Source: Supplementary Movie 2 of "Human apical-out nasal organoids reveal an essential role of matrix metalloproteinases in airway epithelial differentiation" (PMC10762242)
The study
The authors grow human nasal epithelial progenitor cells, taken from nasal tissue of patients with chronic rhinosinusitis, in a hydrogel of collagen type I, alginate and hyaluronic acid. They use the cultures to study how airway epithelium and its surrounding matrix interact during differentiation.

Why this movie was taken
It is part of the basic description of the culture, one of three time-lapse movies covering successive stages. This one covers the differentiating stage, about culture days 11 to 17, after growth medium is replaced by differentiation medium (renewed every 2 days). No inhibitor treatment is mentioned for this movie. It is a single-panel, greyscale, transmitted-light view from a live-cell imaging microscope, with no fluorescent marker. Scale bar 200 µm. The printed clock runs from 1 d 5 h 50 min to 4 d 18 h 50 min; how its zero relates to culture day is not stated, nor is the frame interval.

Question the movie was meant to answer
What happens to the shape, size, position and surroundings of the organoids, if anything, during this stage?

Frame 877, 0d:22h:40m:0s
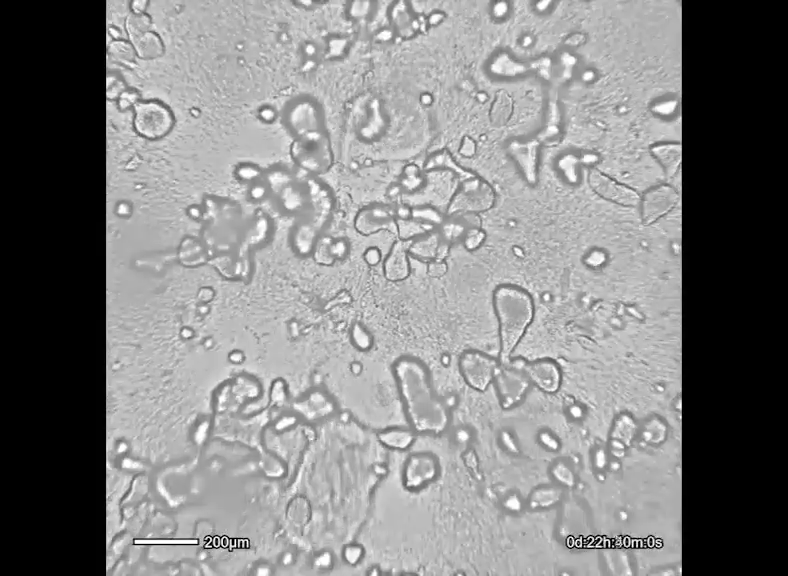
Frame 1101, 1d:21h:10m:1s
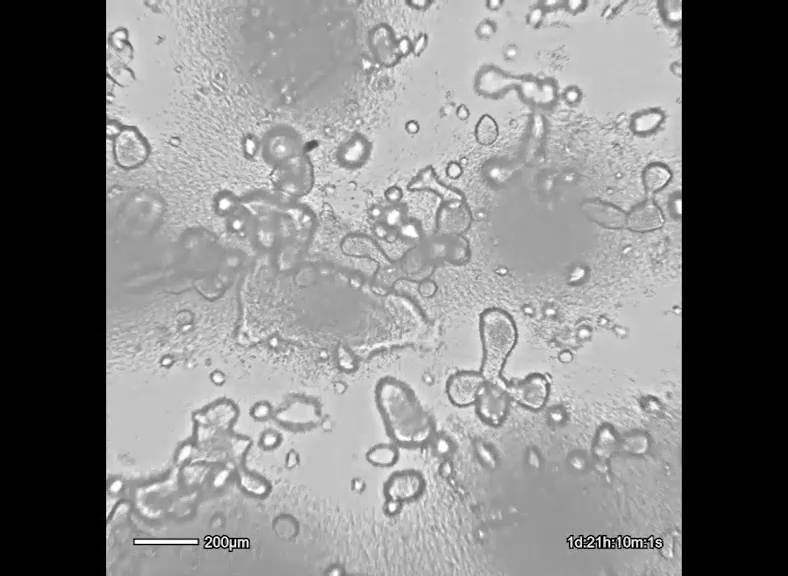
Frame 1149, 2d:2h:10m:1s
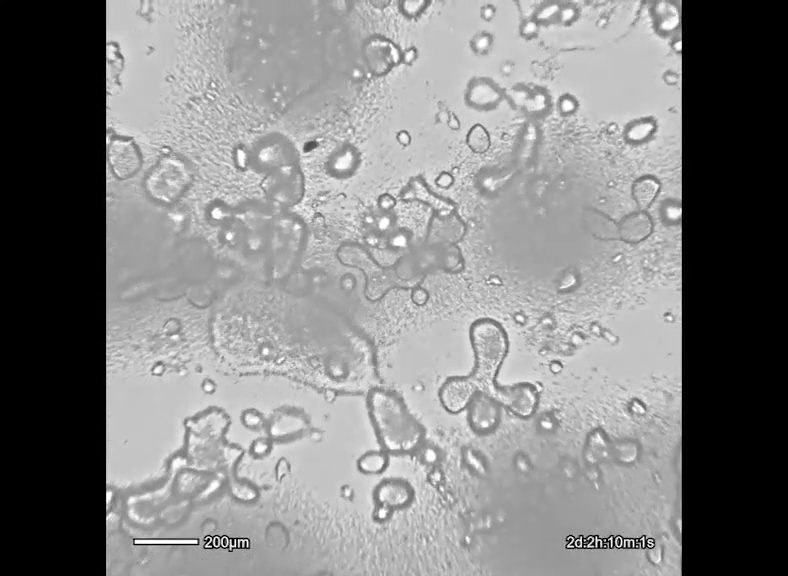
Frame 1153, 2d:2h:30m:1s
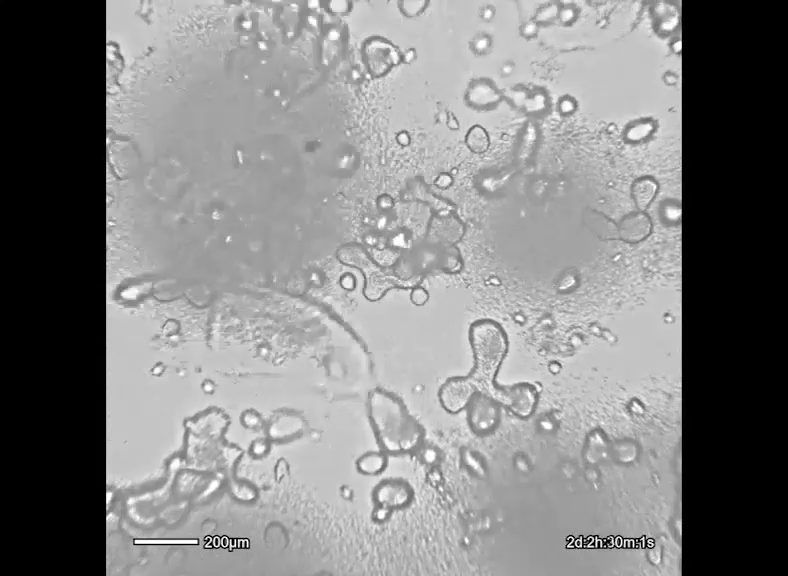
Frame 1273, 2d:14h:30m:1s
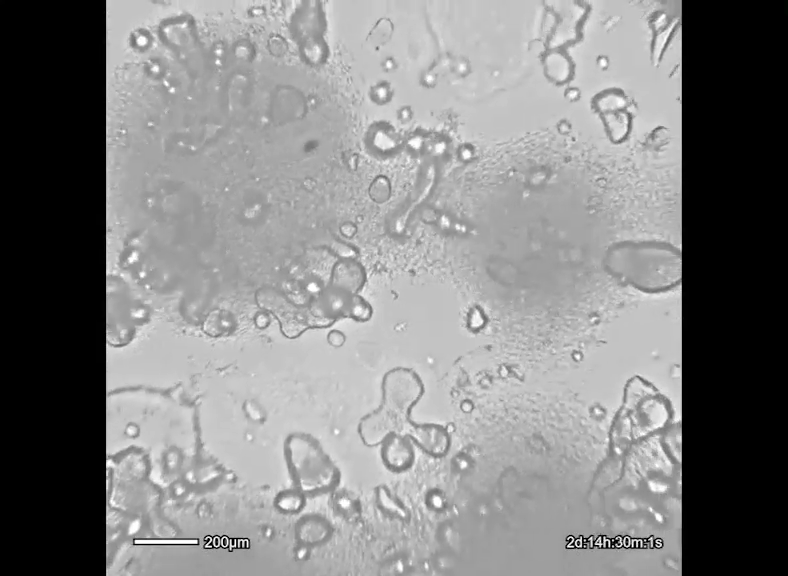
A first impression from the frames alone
A broad translucent sheet travels, arrests, returns and reverses, switching between convex and cornered edges. Seen: the earlier notes measured roughly 40-55 µm per hour upward, a pause, a downward advance of nearly 100 µm relative to organoids, then a retreat with squared corners. One corner later relaxed into an arc. Inference: a repolarising epithelial sheet, perhaps on a gel surface or the dish, coexists with embedded organoids. Gel film moved by fluid is harder to fit with reversal and corner release, but is not excluded.

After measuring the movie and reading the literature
Two travelling sheets meet, merge, stall, then reverse
In one recording of a nasal organoid culture, two thin sheets, probably of cells, glide between the organoids, meet, appear to become one, nearly stop for about 8 hours and then move slowly back while one side pulls in.

What cannot be settled comes first. Nothing in the movie is labelled, nuclei are not resolved, there is one focal plane and no medium-change log. Cell identity, true joining and the cause of the stall are therefore inferences, and the whole sequence was measured in one patch.

Thin translucent patches with sharp edges travel between the organoids in the second recording of Movie 2. I tracked the edges of the patch that enters from the bottom against nearby organoids, so drift is removed. The first reader's account holds. The patch rises at about 45-70 µm/h, nearly stops for about 8 h, and then its upper and lower edges descend at about 13-16 µm/h, about 100 µm in all. Its right edge stays put until about frame 1105 and then withdraws at 47-63 µm/h. The left edge never fully stopped: it moved in, then out. Corners sit on small organoids or debris; the last one stays square to about frame 1276 and is an arc by 1285-1291.

One event was missed. A smaller patch comes down from under the organoid cluster and meets the rising patch at frames 940-955. The notch between them fills, and one outline follows (1 of 1 followed meeting). Hand-drawn areas sum to about 147 thousand µm2 before and are 124-136 thousand after. That fits joining with some compaction, but also partial overlap.

Some drama is optical. Dark discs, present in Movie 1 before organoids form, appear and coalesce. They account for the patch's dark core and for part of its sudden change at 1150-1153. Reversal had begun hours earlier.

Crawling cell islands fit best: patches move in different directions at the same time, one edge holds while another retracts, and reversal starts without a plate jump. I do not claim that the meeting caused the stall. The rear kept rising for about 5 h afterwards, and the stall coincides with arrival at an organoid cluster.

Movie 3 shows travelling sheets by eye, but no merger or reversal was measured; sampled frames of Movie 1 show none. Movies 4 and 5 cannot test it.

The paper says organoids move and merge, and in review attributes movement to gel degradation and cilia. I found no description of these sheets in the text or in the figures opened (Fig. 1, Supplementary Figs 1-2); Supplementary Figs 3, 4 and 7 and Fig. 4 were not opened. Migrating, fusing organoids and reversing flow after monolayer collision are known. This is a new case of a known kind, seen once.

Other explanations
Not mutually exclusive. 1) Arrest by obstruction or tethering at the organoid cluster, or a spontaneous change of direction, instead of by collision: about 65% together. 2) Two sheets overlapping at different depths without joining, 30%: the area shortfall of 7-16% fits; one shared outline for about 19 h (955-1150) argues against. 3) Detached gel film or mucus moved by fluid, about 7%: no nuclei resolved, but opposed simultaneous travel, smooth motion for about 17 h and one edge fixed while another retracts fit poorly. 4) Stage, medium-change or gel drift as the whole cause, under 3%: motion is organoid-referenced, and the one large jerk comes about 20 h after reversal starts; an influence of medium change on timing is untested. 5) Optical artefact from dark discs (probably condensation or bubbles; present in Movie 1 before organoids form) as the whole cause, under 3%; it does account for the dark core and part of the 1150-1153 change. 6) Cilia-driven gliding, the authors' general account of organoid movement, as the driver: about 10%, untested here.

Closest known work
Nearest opened: PMC6514079: chicken intestinal organoids migrate at 10-20 µm/h in Matrigel, collide and fuse. Same: autonomous travel, collision, fusion. Differs: 3D bodies, slower, other species and tissue. PMC9276766 (opened): colliding MDCK monolayers; in matched tissues velocity at the boundary reverses soon after collision, and fused tissues come to act as one. Differs: large patterned expanding monolayers, not travelling islands among organoids. PMC10762242 (source, opened): organoid movement and merging. PMC4552721, PMC5161303 (abstracts only): contact inhibition and collision of single cells. Spontaneously migrating cell aggregates, known from memory, did not come up in three searches: an untested lead that would reduce novelty. Left as new: one described case of flat travelling patches in a nasal organoid culture that meet, share one outline, stall and reverse.

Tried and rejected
Stage or gel drift as the cause (organoid-referenced tracking). Dark centre as thickening of the sheet (it switches with illumination discs). Reversal as a product of disc coalescence at 1150-1153 (both edges were already descending by 1085). Final corner rounding as a product of the field jerk at 1258-1264 (corner persists to about 1276). Not testable here: medium exchange, cell identity, depth, and collision as cause.

